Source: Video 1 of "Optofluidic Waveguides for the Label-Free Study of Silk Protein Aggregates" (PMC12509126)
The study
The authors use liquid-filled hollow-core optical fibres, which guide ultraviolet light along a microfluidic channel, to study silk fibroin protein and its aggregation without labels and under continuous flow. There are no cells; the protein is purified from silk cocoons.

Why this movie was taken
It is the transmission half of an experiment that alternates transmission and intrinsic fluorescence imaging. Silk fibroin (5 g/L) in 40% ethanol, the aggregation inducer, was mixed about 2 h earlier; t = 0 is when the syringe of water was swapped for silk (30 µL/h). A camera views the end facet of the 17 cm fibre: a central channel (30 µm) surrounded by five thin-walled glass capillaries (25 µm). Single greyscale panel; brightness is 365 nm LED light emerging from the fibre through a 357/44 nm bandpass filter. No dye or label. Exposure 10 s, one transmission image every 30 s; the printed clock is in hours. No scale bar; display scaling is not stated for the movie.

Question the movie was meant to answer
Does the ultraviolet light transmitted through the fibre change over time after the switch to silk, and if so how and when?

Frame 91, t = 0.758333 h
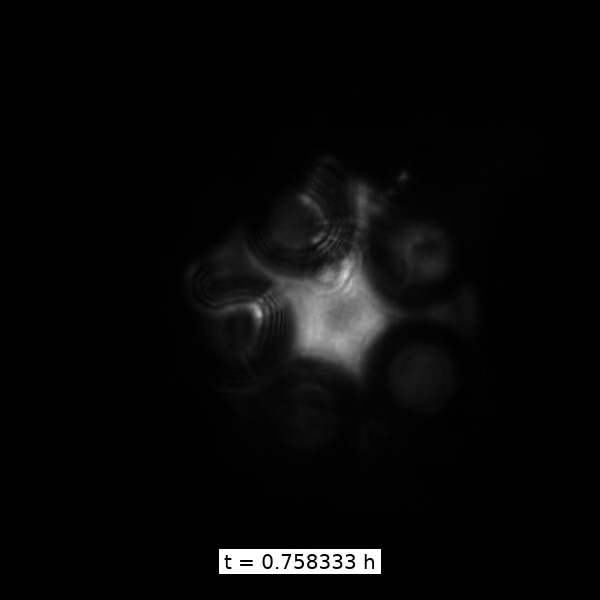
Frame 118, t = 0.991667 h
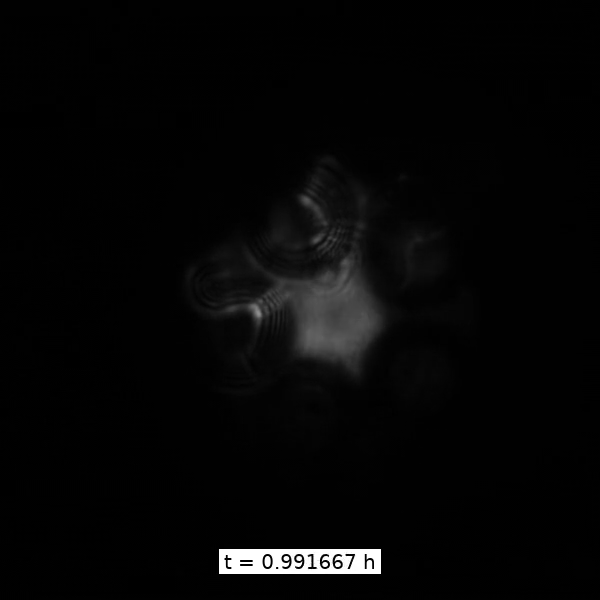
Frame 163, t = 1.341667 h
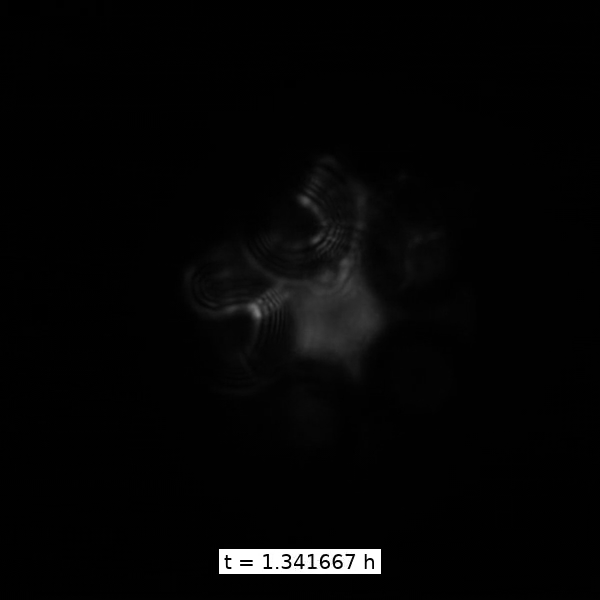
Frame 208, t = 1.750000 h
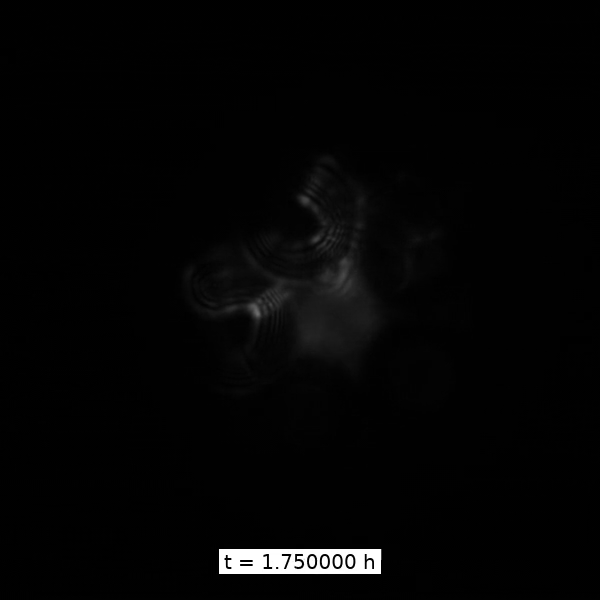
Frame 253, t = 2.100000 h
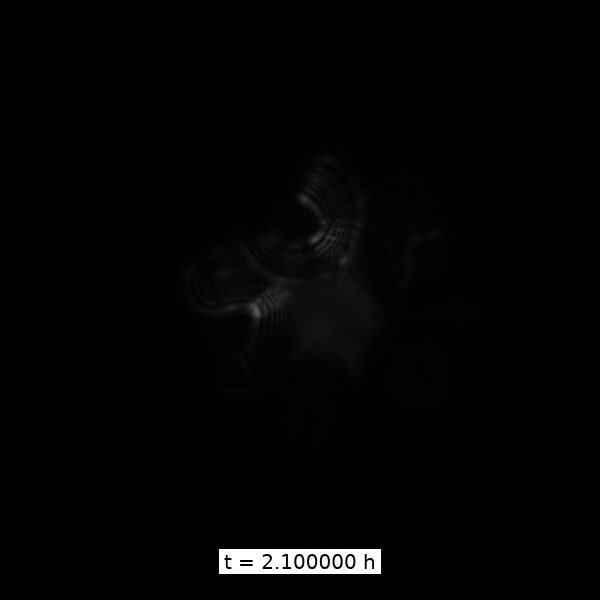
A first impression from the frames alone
Core keeps dimming without a final plateau although silk's own emission has nearly levelled off. Seen: the core is near its starting brightness at 0.817 h, about half at 0.99 h, and keeps fading to roughly a tenth at 2.1 h, well beyond several fibre refills. Notes from the paired fluorescence movie: core emission rises only about 14% from 1.34 to 1.75 h, while the implied attenuation rises by about half if the display is linear. Established: fibroin absorbs little near 357 nm, and ethanol promotes β-sheet packing and aggregation. Inference: each unit of silk costs more light as time passes, either because assemblies grow or multiply in the ageing mixture or because a fibroin film builds up on the glass. Transmission over 17 cm may therefore report aggregation state and not simply protein amount.

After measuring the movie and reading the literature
Silk glow levels off mostly by self-dimming
In one run, a silk-filled fibre kept darkening after the silk's glow in its core seemed to level off, but the same darkening also dims that glow on its way out, and allowing for this removes most, though perhaps not all, of the apparent extra light loss per unit of silk.

This is one run without a replicate or an ethanol-only, fresh-silk or rinse control, so cause cannot be settled.

The first reader saw the light through a silk-filled fibre keep falling after the silk's ultraviolet glow seemed to stop rising, and inferred that each unit of silk costs more light with time.

The numbers are right. Core transmission is 0.51 at 0.99 h, 0.29 at 1.34 h, 0.16 at 1.75 h and 0.09 at 2.1 h. Between 1.34 and 1.75 h attenuation rises 47% and core emission 13%, on a fixed linear display. There is, however, a later plateau near the camera floor, as the paper reports.

The inference is weaker than it looks. The glow has nearly the probe's wavelength and travels down the same liquid to the same camera, so what dims the probe dims the glow. If emission per unit attenuation is constant, core glow should follow the fraction of light lost. At 20 time points from 0.95 to 2.12 h it does, within 2.6%; proportionality to attenuation fails. With a full-length correction, the 30% excess between 1.34 and 1.75 h shrinks to 2%. Emission elsewhere has not levelled off: the halo rises 33%, and capillary or hole regions 21-29%.

Some measurements go the other way. Only about 5 cm is lit, at an unstated position. Where the photo and diagram suggest, the 1.34-1.75 h excess is -1 to +6%; nearer the camera it is 13-20%. Restricting the test to 1.3-2.12 h gives exponents of 1.09 for full length, 0.98-1.20 for plausible lit positions and 1.25 for the halo. Attenuation per halo emission grows 11% to 1.75 h and 19% to 2.05 h from 1.34 h, though only 1% and 9% from 1.1 h. So self-dimming explains most of the apparent excess, but 0-20% may remain.

Why silk signal keeps rising is inferred. The authors attribute most of the rise to slow displacement of water. A fluorescent film, or emission yield growing with aggregation, could give the same relation.

One separation is clear but later: at 2.12-2.40 h the loss rate triples with nearly flat core and halo emission, then wall light and capillary glow fall. Gelation, film or blockage could do this; it is one event, already visible in Fig 5c.

The paper plots both curves but not the cross-plot. The nearest physics is textbook: fluorescence proportional to absorbed fraction. Next test: raw images with a known lit position, ethanol alone, and a water rinse.

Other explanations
Causes of rising loss; they can coexist and the likelihoods overlap.
1. Suspended assemblies grow at constant silk load. About 10% as the main cause. Against: at constant load and yield self-absorption should lower core emission from 1.34 to 1.75 h even for a lit zone at the facet (my calculation); it rises 13% and the halo 33%. Cuvette absorbance at 357 nm rises little in the first ~5 h (Fig 4), though conditions are not clearly the same. For: emission yield may rise with aggregation (stated as expected in the source) and mimic load. As a minor contributor, 0-20% excess, about 40%.
2. Fibroin film or retained aggregates on glass. About 35%, before or after 2.1 h. A fluorescent film would add emission and loss together, so the key test cannot separate it. For: paper reports permanent adsorption at high concentration; wall light and capillary emission fall after 2.1 h. Against before 2.1 h: wall-region transmission falls modestly (25.7 -> 23.5 and 52 -> 33 from 1.34 to 2.1 h).
3. Ethanol/index change in waveguide loss. About 5% as main cause; no ethanol-only run. It would not raise halo and capillary emission.
4. Lamp or coupling drift. About 5% before 2.1 h; baseline is steady for 0.6 h and the SI states LED stability over 2 h. In-coupling blockage could contribute to the 2.12-2.4 h step but does not explain falling capillary emission.
5. Display or detector. About 2%: linear curves, 14 saturated pixels in the first transmission frame, 42-75 bright capillary pixels in fluorescence peak frames.

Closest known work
PMC12509126 (source, opened) is nearest: same run, both curves plotted, infiltration named as the main cause of rising fluorescence. Left over here: the attenuation-emission cross-plot and its correction, a re-analysis and not a new phenomenon.
PMC4114876 (opened, passages): recorded fluorescence is proportional to the fraction of light absorbed, not to absorbance. Same form; primary (excitation) filter in cuvettes, here a secondary filter along a waveguide.
PMC12873384 (opened, passages): silk gelation by neutron scattering, turbidity and ThT; turbidity and ThT differ in timing. Acid gelation and dye, no waveguide.
PMC10091410 (opened, passages): regenerated fibroin self-assembly kinetics, lag, secondary nucleation, shear; no waveguide.
PMC10334427 (opened, passages): hollow-core fibre absorption; about 10 µL (ten core volumes) to replace a sample, dead volume <55 µL. Supports slow exchange; no silk.
The authors' earlier fibre paper (Methods Appl. Fluoresc. 2022) was not available to open.

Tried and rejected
Display non-linearity: rejected. Core saturation and repeated frames: not a problem. Part of one bright left capillary region saturates in fluorescence (23% of pixels at 2.1 h) and is not relied on. A proportional to raw core emission: fails. Halo as simple image flare: unlikely, since halo/image ratio rises from 0.18 at 1.34 h to 0.33 at 3 h; its light path is still inferred (outer glass). My first statement that the halo tracks A with exponent near one is narrowed: true over 0.95-2.12 h, not over 1.3-2.12 h. Whole-fibre and capillary exponents of 0.4-0.9 mix light paths; they point opposite to an excess and were not used. Predicting loss from Fig 4 absorbance: dropped, cuvette concentration is ambiguous. Mid-fibre correction after 2.15 h: mostly predicts falling core emission where it is flat, so that model is incomplete and no claim is made there.

